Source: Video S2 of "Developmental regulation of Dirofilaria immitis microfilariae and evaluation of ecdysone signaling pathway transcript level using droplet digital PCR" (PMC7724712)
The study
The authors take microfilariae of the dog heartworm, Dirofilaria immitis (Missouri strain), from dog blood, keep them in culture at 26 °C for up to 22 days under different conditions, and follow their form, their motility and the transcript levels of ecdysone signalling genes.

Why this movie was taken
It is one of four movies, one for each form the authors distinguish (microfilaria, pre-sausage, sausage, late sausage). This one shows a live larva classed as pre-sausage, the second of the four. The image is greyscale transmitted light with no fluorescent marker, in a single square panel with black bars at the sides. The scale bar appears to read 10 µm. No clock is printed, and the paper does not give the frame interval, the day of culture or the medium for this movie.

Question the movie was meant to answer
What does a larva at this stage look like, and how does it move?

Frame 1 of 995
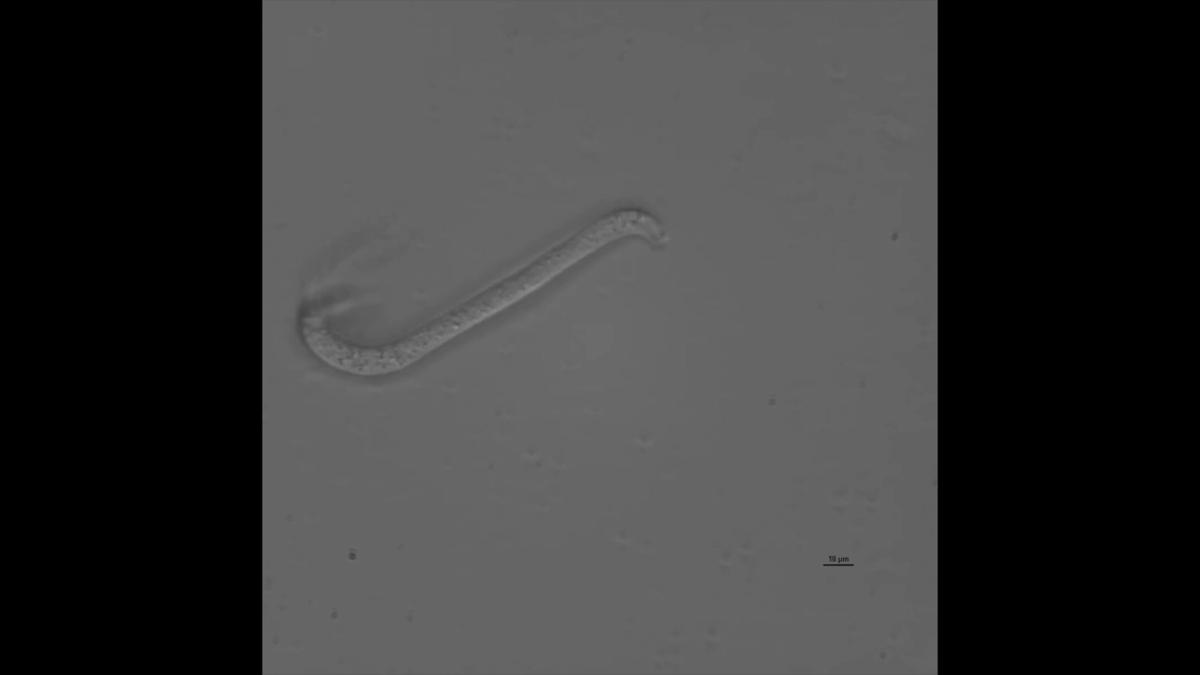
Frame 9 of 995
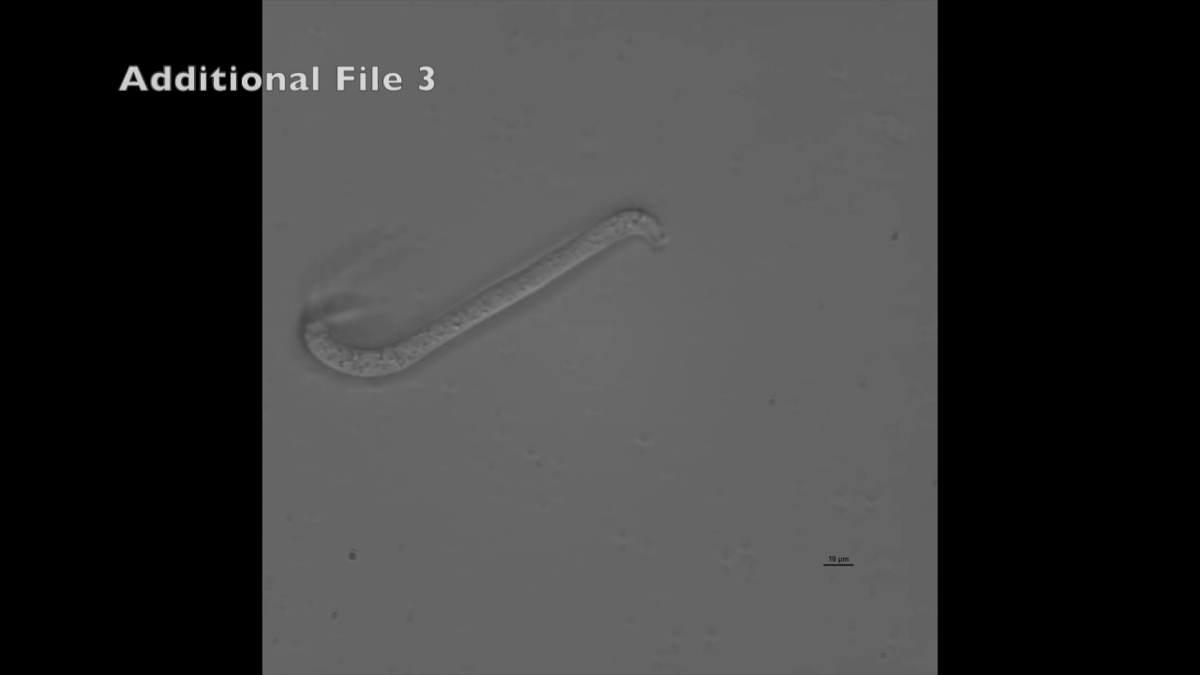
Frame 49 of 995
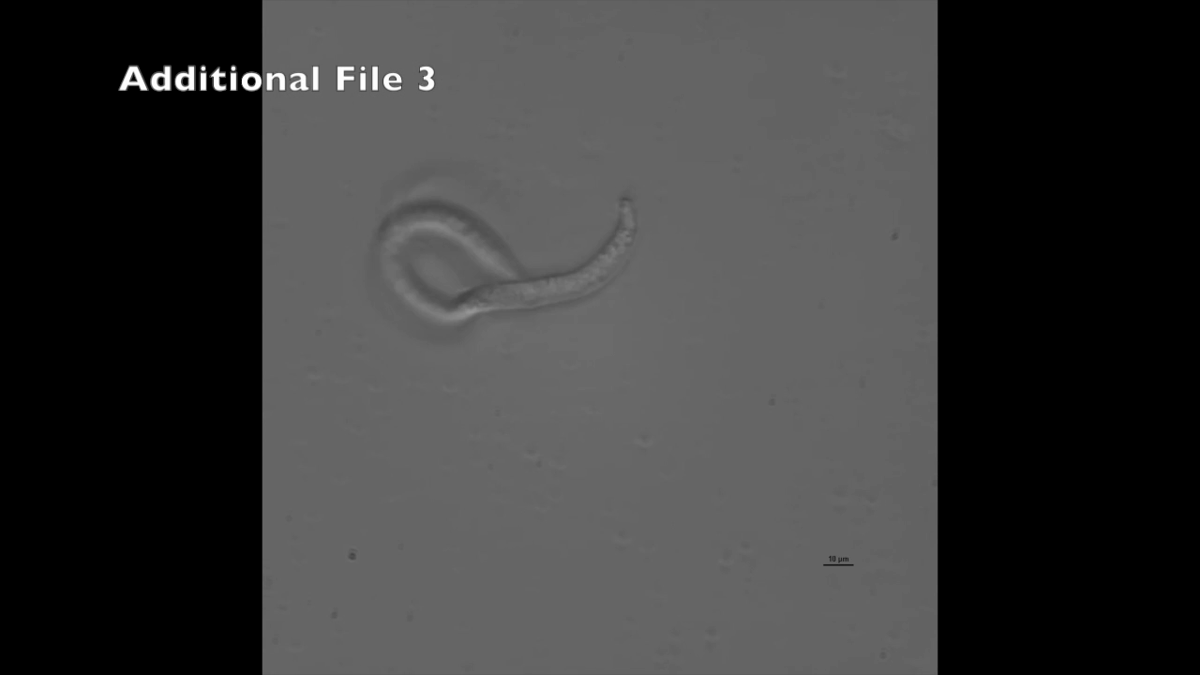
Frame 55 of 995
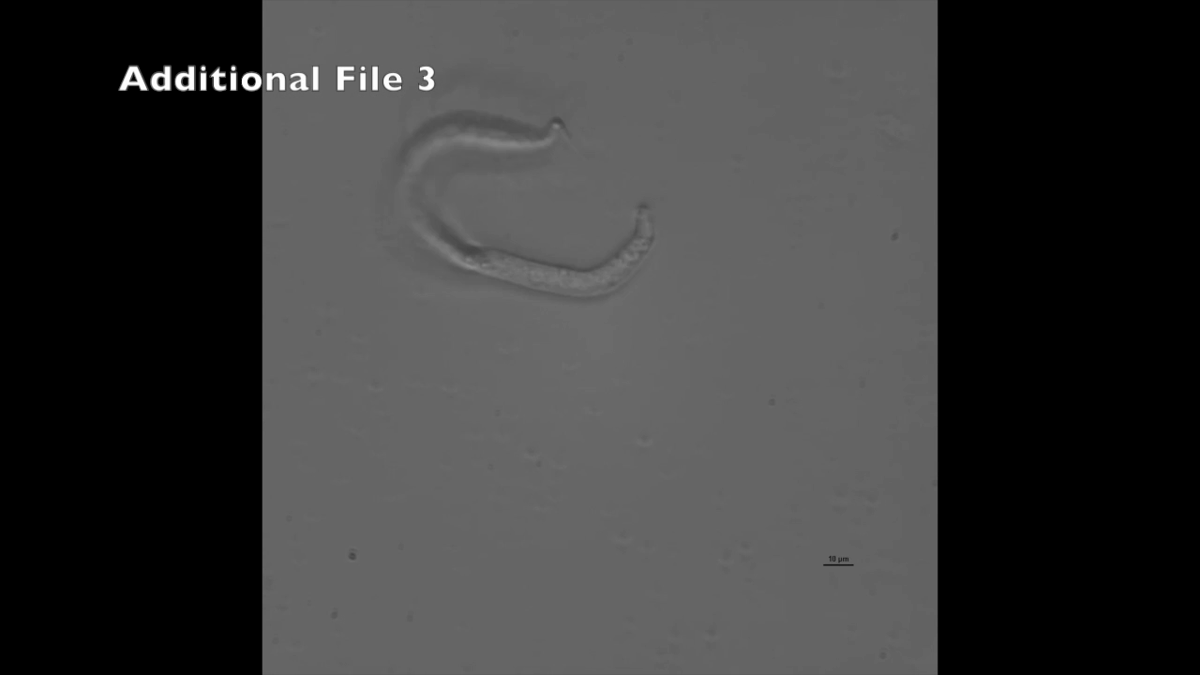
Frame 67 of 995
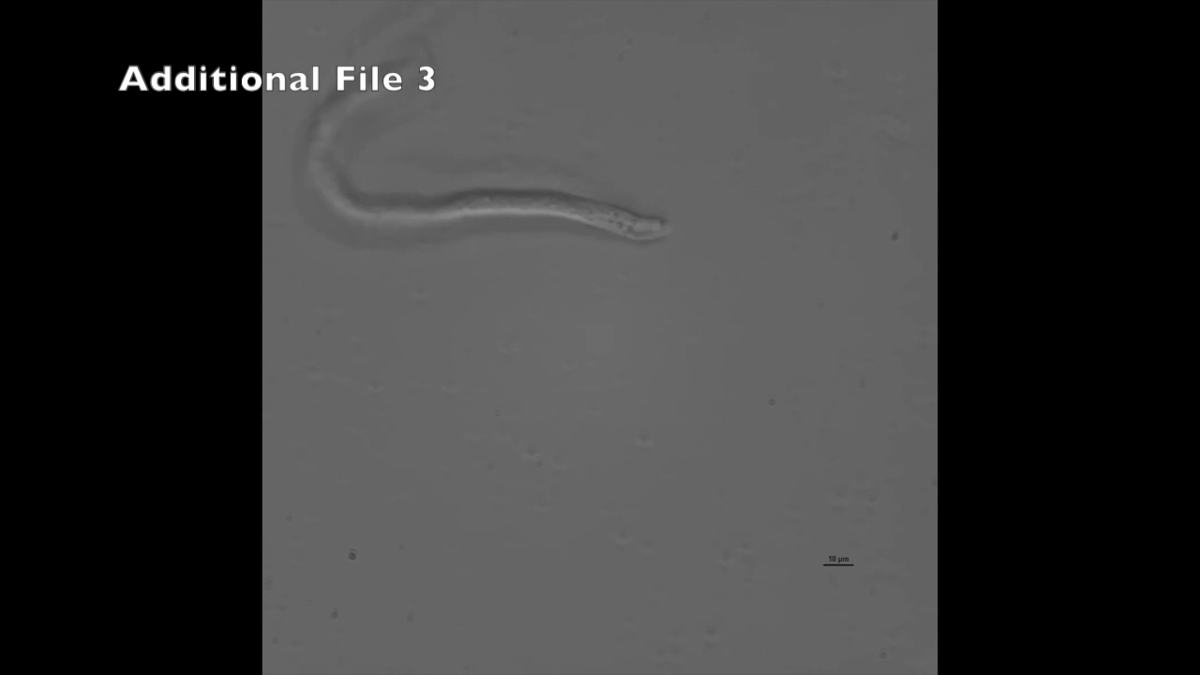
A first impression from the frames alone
The larva seems pinned at a point just behind its head tip, not at the tip itself. Seen in the sampled frames: the head tip stays within about 15-20 µm of one place for the whole movie, although the trunk sweeps to both sides of it. Its place follows heading: displaced upward and left in the panel when the head points up (49, 369, 781), rightward when it points right (142, 907, 993). By rough eye estimate, a point about 10 µm behind the tip stays more tightly clustered than the tip. The head also stays sharp while the rest leaves focus, and background specks keep their sharpness and place, so the head probably stays at a constant depth near the glass. Weak thrust alone would let a free body drift or recoil; repeated return to one point suggests adhesion by surface or secretion, or trapping. The notes considered only the tip.

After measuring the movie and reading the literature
Heartworm larva seems held just behind its head
In this movie of one young heartworm larva, the body thrashes around a small spot about a hundredth of a millimetre behind the head tip, moving as if it were loosely held there and not swimming free.

The first reader suspected that this heartworm larva turns around a point just behind its head and not around the tip. In this one larva the pixels bear that out. In 363 of 415 frames up to frame 830, the tip wanders with a standard deviation of 6.7 µm, a point 9-10 µm behind it with 2.6 µm, and a point 20 µm behind it with 5.6 µm. Keeping every frame changes little. Four of five time windows put the steadiest point at 9-11 µm and the last at 14 µm. The background does not drift. After frame 830 tracking fails, and three frames checked by eye agree. The hold is loose: the steady point shifts by a few µm, and optical flow over short steps shows no clear minimum at 10 µm.

Is something outside the larva needed? Adhesion itself cannot be tested here. A body with nothing holding it in a viscous fluid must keep its centre nearly still and let its head swing. In four of four traced stretches, 78 frames in all, a free larva making the same shapes would have moved the point behind its head three to five times farther than observed and kept its centroid within about 1.3 µm; the real centroid moved by 1.6-5.5 µm. So the larva is probably held. Yet the torque from the same flat, partial calculation was least near 84 µm and not at the head, so the place of the hold rests on tracking alone. The cause is untested: no strand, cell or glue is seen.

The other movies do not establish a repeat. The microfilaria of Video S1 seems held by one end, but that end is too blurred to measure. A sausage-stage larva in Video S3 has a free head. The late sausage hardly moves. Nothing here extends beyond one animal.

The source paper says only that movement is slowed at this stage. Fig. 2c shows a debris clump beside one later-stage head, suggestive and no more. One-ended holding is already known: Brugia microfilariae bind endothelial cells by either end, and Litomosoides microfilariae bound by one end move from side to side; neutrophil nets clasp the front of heartworm L3. What is left as new is a measured pivot about 10 µm behind the tip in one cultured heartworm larva, a new case of a known kind. Coated glass, gentle flow and more larvae would decide whether it is stickiness, debris or friction.

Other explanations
1. A free body with weak thrust that happens to stay: about 10%. Against: 4 of 4 stretches disagree with a force-free body. For: flat model, wall effects only mimicked by drag ratio, torque not least at the head.
2. Pinned at the tip itself: about 5%. Against: tip SD 6.7 µm against 2.6 µm at 10 µm. For: mean optical flow is least near the tip.
3. Tracking or drift artefact behind the pivot: about 3%. Drift is negligible, the result holds without exclusions and in 4 of 5 windows.
4. Tether or trapping in debris, a gel strand or cell remnant unseen in this contrast: about 25%. For: a debris clump lies on one sausage-stage head just behind the tip in Fig. 2c; neutrophil nets clasp the front of D. immitis L3. Against: no strand or cell is seen at the head.
5. Friction of a head pressed on the surface, spread over several µm, without adhesion: about 15%. For: sharp head, loose pivot, weak flow minimum. Against: it must resist the trunk for the whole movie.
Rivals 4 and 5 are also ways of being held from outside.

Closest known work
Nearest opened: PMC5436873. Brugia malayi microfilariae adhere by one end, anterior or posterior, to endothelial cells, few bind gelatine-coated flasks; Litomosoides microfilariae bound by one end move from side to side; damaged B. malayi microfilariae are said to bind plastic. Same: one end held while the body waves. Differs: other species, cells as substrate, complement, no pivot measured. Left as new: only the measured pivot about 10 µm behind the tip, in one cultured D. immitis larva.
PMC5951940 (opened): canine neutrophil nets form clasps mainly at the anterior of D. immitis L3. Same species and end; other stage, neutrophils present.
PMC10636073 (opened): progressive and stationary movements of canine microfilariae, no mechanism.
PMC7724712 (source, opened): no mention found.
PMC7788973 (not opened; opening seen): jird cells attach to D. immitis larvae.
From memory, untested: diagnostic handbooks say D. immitis microfilariae wriggle on the spot. Older and German-language literature is not reachable here.

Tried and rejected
Torque-free-point localisation: least at about 84 µm, did not pick the head. Optical-flow speed minimum: weak, broad, mean least near the tip. Automatic tracking after frame 830: fails when trunk overlaps head; 3 frames checked by eye instead. Video S1 occupancy map: narrows towards the lower right but stays about 46 µm wide, no pivot measurable. Checks failed technically (memory, missing file).

